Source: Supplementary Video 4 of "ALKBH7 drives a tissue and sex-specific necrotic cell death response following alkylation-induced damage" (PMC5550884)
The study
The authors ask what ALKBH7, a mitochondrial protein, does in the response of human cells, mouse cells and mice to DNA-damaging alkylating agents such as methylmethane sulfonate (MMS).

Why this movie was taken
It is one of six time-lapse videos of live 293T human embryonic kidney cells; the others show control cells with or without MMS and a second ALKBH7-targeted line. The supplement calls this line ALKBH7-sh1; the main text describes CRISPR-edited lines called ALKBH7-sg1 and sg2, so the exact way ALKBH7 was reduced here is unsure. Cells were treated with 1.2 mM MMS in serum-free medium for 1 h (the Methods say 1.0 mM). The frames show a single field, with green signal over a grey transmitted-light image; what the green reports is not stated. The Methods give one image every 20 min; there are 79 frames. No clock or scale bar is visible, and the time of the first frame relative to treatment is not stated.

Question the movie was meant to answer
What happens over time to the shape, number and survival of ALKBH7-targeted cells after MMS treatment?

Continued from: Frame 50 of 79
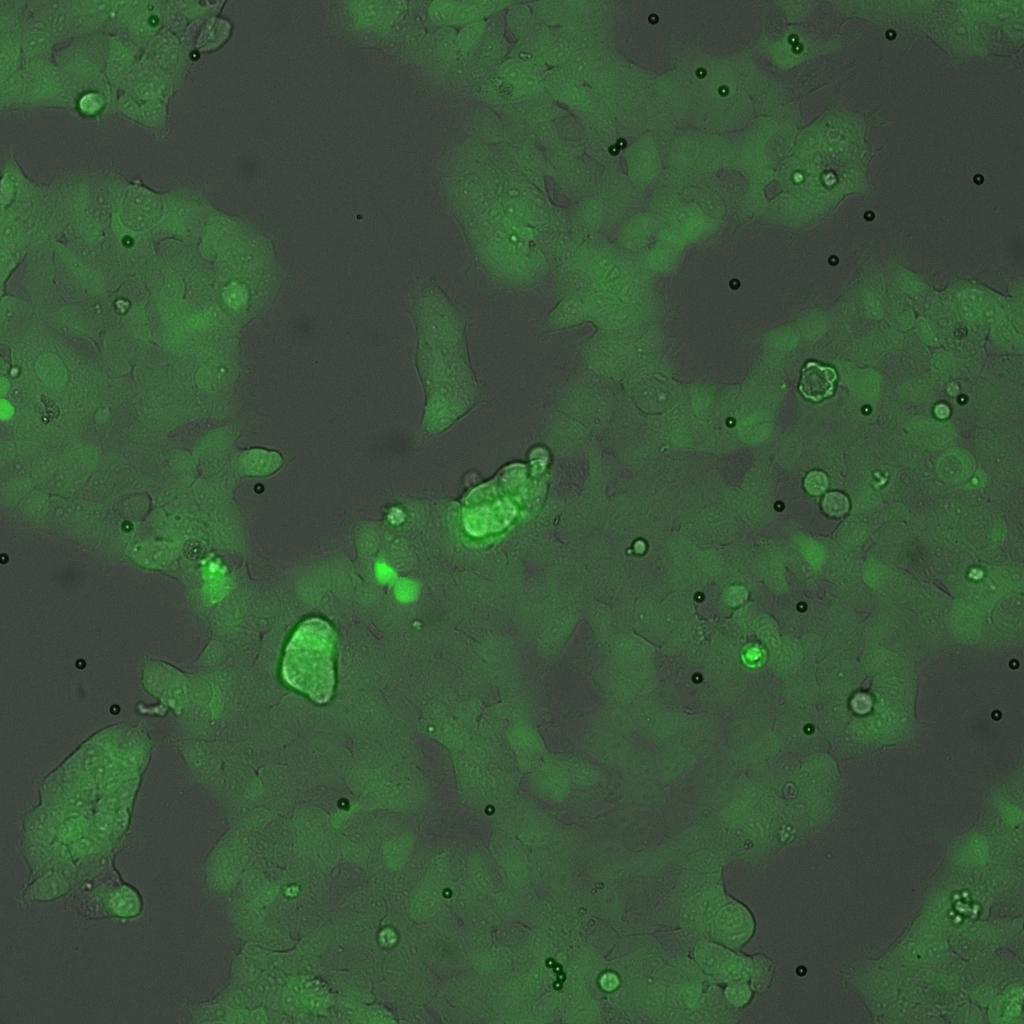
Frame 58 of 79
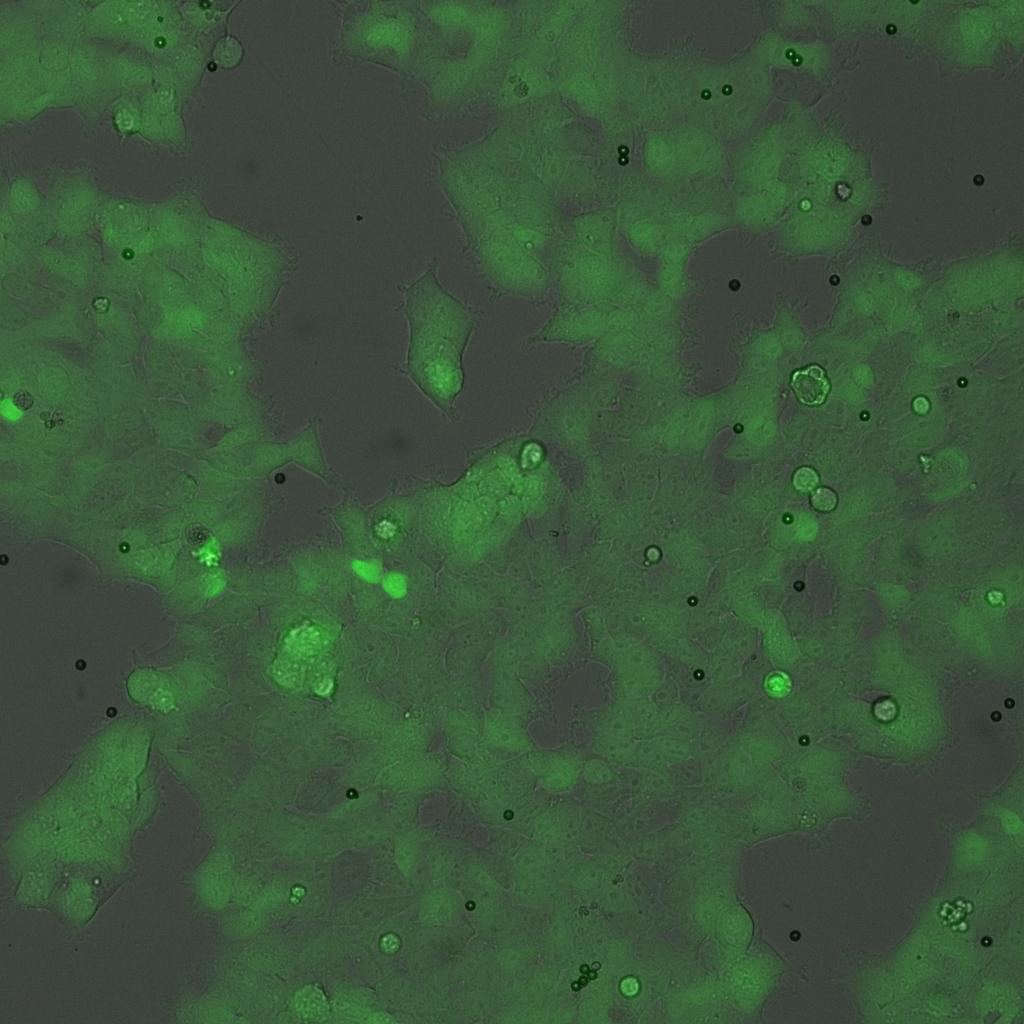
The two arrived clumps are giving up their compact shape and joining the living layer, a behaviour that needs ATP, working actin and new adhesions. The one by the central bridge flattens steadily until separate cell outlines show across it, leaving one round cell at its tip. The smoother one holds its edge for over an hour, then loosens into lobes. In other aggregates, spreading begins when grip on the substrate outweighs cell–cell cohesion, and that probably applies here. Their fading fluorescence fits thinning cells better than lost label.

The former isolated sphere, now on the left sheet, stretches into a pointed triangle, so it has recovered adhesion whatever its ploidy. The free-standing colony spreads too, and its bulging end cell flattens.

Gap closure is uneven. Cells close in around the round pair until little of its opening is left, while an opening in the central sheet becomes rounder with little net change in size, as if tension along its rim balances spreading. The round pair persists, and so does the small blebbed cell by the central bridge. The compact cell remains a bright core in a paler rim. No general rounding or retraction appears.

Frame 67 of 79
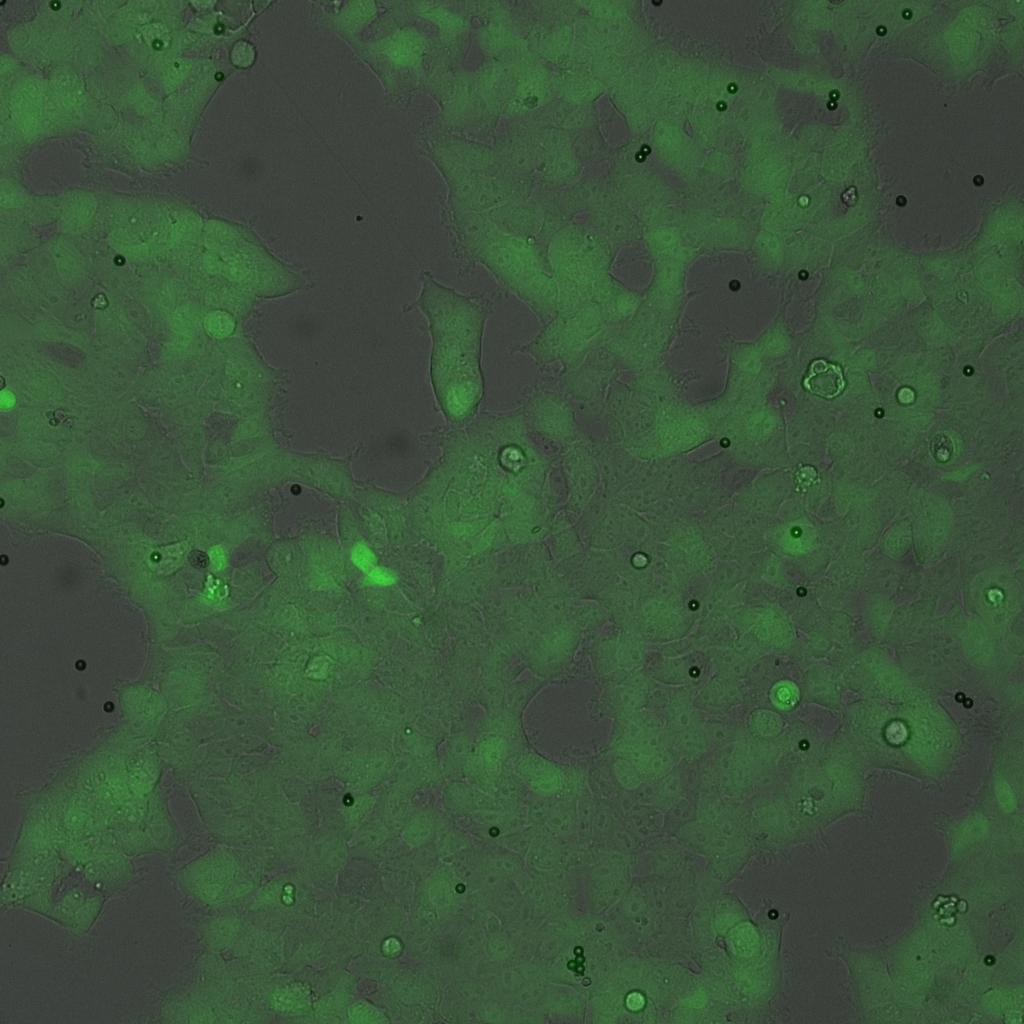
Most cells remain alive and are knitting separate groups into one sheet. Over about three hours both arrived clumps finish flattening, the smoother one leaving only a small raised cell, so their cells kept adhesion and motility. The former sphere, the triangular cell on the left sheet, stretches across the gap and meets the central sheet within an hour or so, which shows full recovery of protrusion and contact. The free-standing colony also joins its neighbours, and the very bright daughters elongate as they attach.

Long-rounded cells are recovering. One of the round pair deforms and blebs, becomes smooth again, then spreads into the layer within about an hour and a half, so its rounding of some 20 hours was reversible. Its partner breaks out in blebs near the end, which could be apoptosis or the same rough phase before spreading. The small blebbed cell by the central bridge also flattens in, about seven hours after the division that probably made it.

The compact bright cell looks less healthy: its core dims within the paler round rim. The central opening widens slightly, then starts to shrink, while a new small one appears in the upper sheet. Losses stay scattered.

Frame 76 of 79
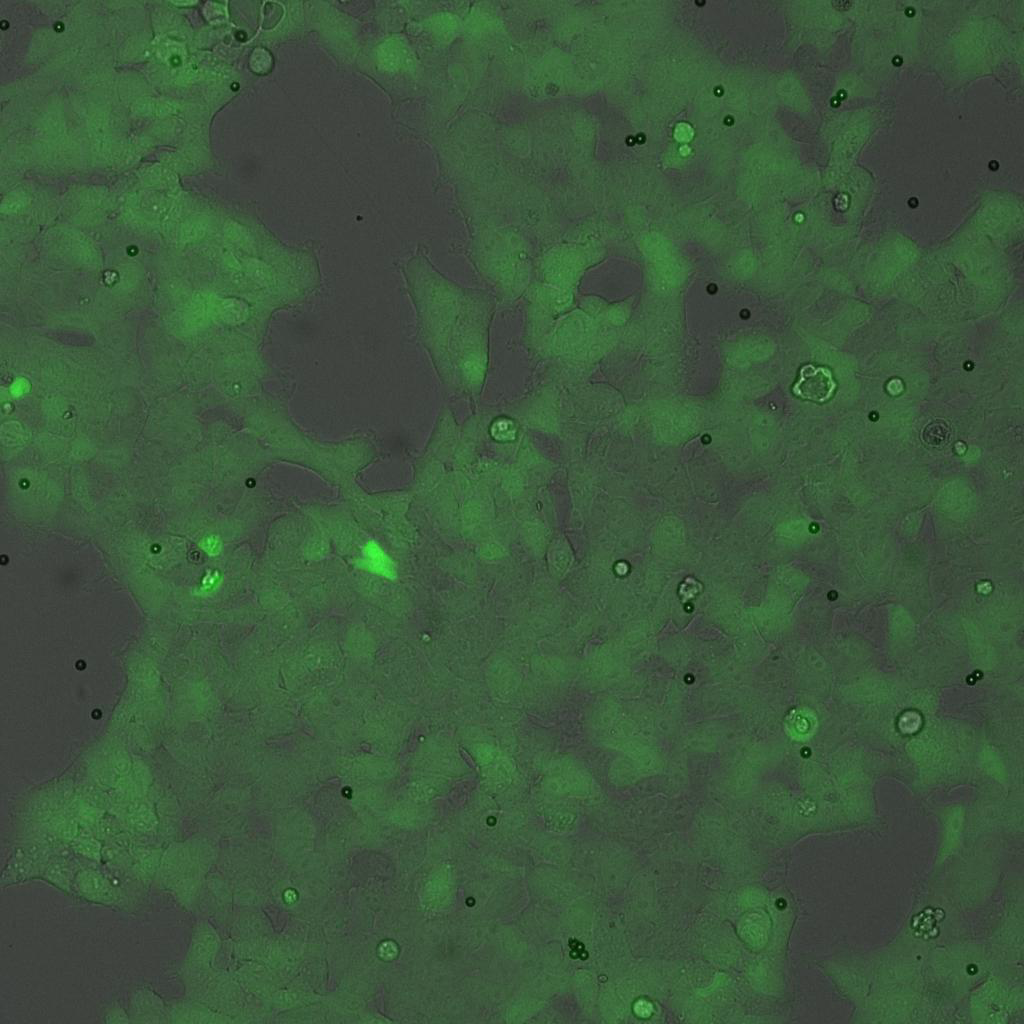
Most cells still have enough energy and adhesion to close gaps. The rounded central opening loses about two thirds of its area over three hours and is nearly sealed. The channel between the two left sheets is bridged midway through the interval and then fills from both sides. Protrusion or traction along the margins probably does this. The elongated group in the large gap broadens into a triangle and reaches the central sheet through thin strands, but the small upper-sheet opening slowly widens, so joining remains uneven.

The second cell of the round pair also recovers: its blebs retract, it becomes a smooth spindle and flattens into the layer within about two hours. Its blebbing was therefore not apoptosis.

Division continues. Beside the compact bright cell, a round cell splits between successive frames into two similar daughters. In the upper sheet a cell stays spherical for over an hour, then blebs and becomes two unequal bodies, an abnormal division or apoptosis. The very bright daughters merge into one wedge, so I cannot tell whether they remain separate.

The compact bright cell dims while its paler round envelope enlarges, which fits degeneration. A fragmented body appears abruptly in the main sheet, either a cell that has just broken up or debris that has settled.

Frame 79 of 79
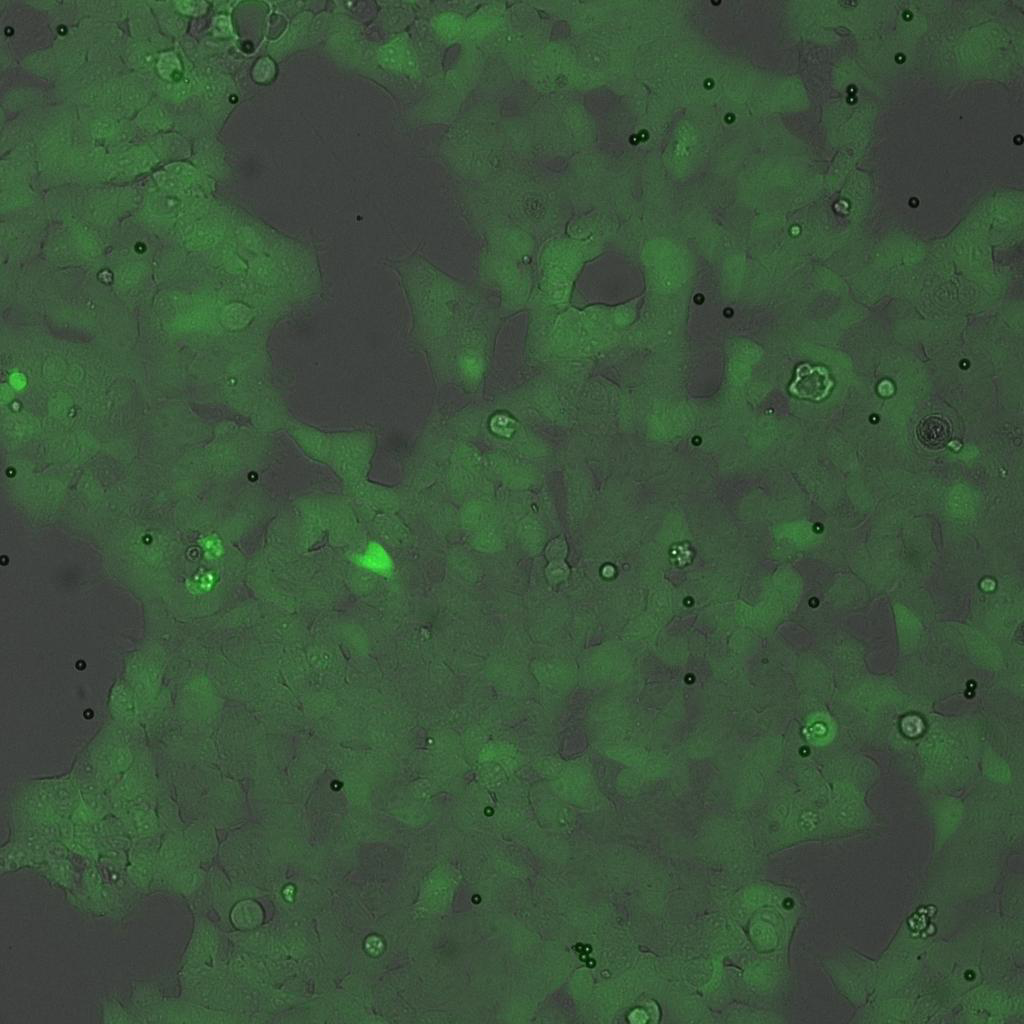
Most cells end the recording, about 26 hours after it began, alive by shape, spread and still cycling. The upper-sheet cell that formed two unequal bodies flattens back into the layer within 40 minutes or so, which favours an unusual division over the apoptosis I also offered, though two separate daughters are hard to make out. In the middle of the main sheet another rounded cell pinches into two lobes by the last frame, probably cleavage, and a new sphere rises near the lower-left margin, perhaps entering mitosis.

Junctions keep remodelling. The pocket beneath the left-to-central bridge widens as the bridge cell narrows, and the upper-sheet opening grows a little, while the sheet edge fills in below the triangular group and firms its weak link. Fragmented cells remain scattered.

This field shows cells dividing and closing gaps after MMS, with sporadic death. In this paper's three MMS-treated control fields, the cells have by now been rounded and shrunken for many hours, while the second ALKBH7-targeted field has spread as this one has. The contrast supports protection by low ALKBH7, although each movie is one field and none shows how much ALKBH7 remains.

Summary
293T cells survive and hold together through ATP-dependent actin tension, adhesion and membrane integrity. MMS methylates their DNA; in other work, heavy alkylation overactivates PARP1 and drains NAD+ and ATP (PMC3889832), and ALKBH7 is required for the resulting necrosis (PMC7442491). Here most cells kept working for 26 hours. They began as a thin network with bridges and gaps, covering about 42% of the field. During the first 4 hours sheets spread to about 50% and several round cells divided, with daughters re-adhering. From about 4 to 9 hours coverage paused and some bridges broke, one because its cell rounded up to divide; by about 12 hours the central link was rebuilt. Coverage then rose to about 68% by 23 hours as sheets advanced, two clumps that had drifted in flattened into the layer, and the free-standing colony joined its neighbours. Most openings closed, though a few formed or widened late. Division continued to the end. Losses were scattered fragmenting cells, and several cells that looked lost, long rounded or blebbed, spread again.

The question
After MMS, most of these ALKBH7-targeted cells stay flat, adherent and able to divide. Cell number probably rises, since divisions are visible (frames 6, 19, 28, 36, 50 and 70), but spreading and arriving clumps also add area, and I made no count. Clear fragmentation is sporadic (frames 34, 42 and 75). The paper's other movies supply the contrast. In three MMS-treated control fields (Videos 2, 3 and 5) cells begin to round and retract at roughly 5 to 9 hours, covered area falls by about a fifth to a third between the first and last frames, and they do not recover. Mock-treated control cells (Video 1) and a second ALKBH7-targeted line (Video 6) spread to about double their starting area. Two lines behaving alike supports protection by low ALKBH7. Limits remain: one field per condition, a denser start here than in any other movie, no measure of ALKBH7 in the movies, and no viability dye. Collapsed control cells stay labelled for many hours, so retained fluorescence does not prove life; shape, spreading and division are the better evidence. Later death is unseen.

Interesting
First, long rounding was often reversible. One isolated cell stayed round from about 7 to 16 hours, formed a furrow-like notch that regressed (frames 42–45), then re-spread undivided and bridged two sheets. Two neighbouring round cells waited some 20 hours, blebbed, and flattened into the layer one after the other (frames 59–64 and 66–74). Mitotic slippage or failed cytokinesis could explain the first; delayed re-adhesion could explain all three. Confidence is high for the behaviour, low for mechanism. Histone and tubulin reporters with DNA-content measurement would test this.

Second, the compact, very bright cell becomes a bright core within a paler round envelope from about frame 49; from frame 58 the core dims while the envelope enlarges. A ring-like cell in the right sheet persists from frame 1 to 79 and becomes lobed. Cell-in-cell engulfment or retained dying cells could explain both. Confidence is good for the shapes, low for cause. Two-colour mixed cultures, confocal sections, lysosome labels and a viability dye would distinguish them.

Third, the arrived clumps stayed compact for hours before spreading, and a raised clump does the same in the mock-treated field, so this is ordinary behaviour of viable cells that MMS did not abolish here. Rounding or detachment need not equal death, which would bias survival counts. Confidence is high for spreading, low for origin. Collecting, viability-staining and replating floating cells would test it.

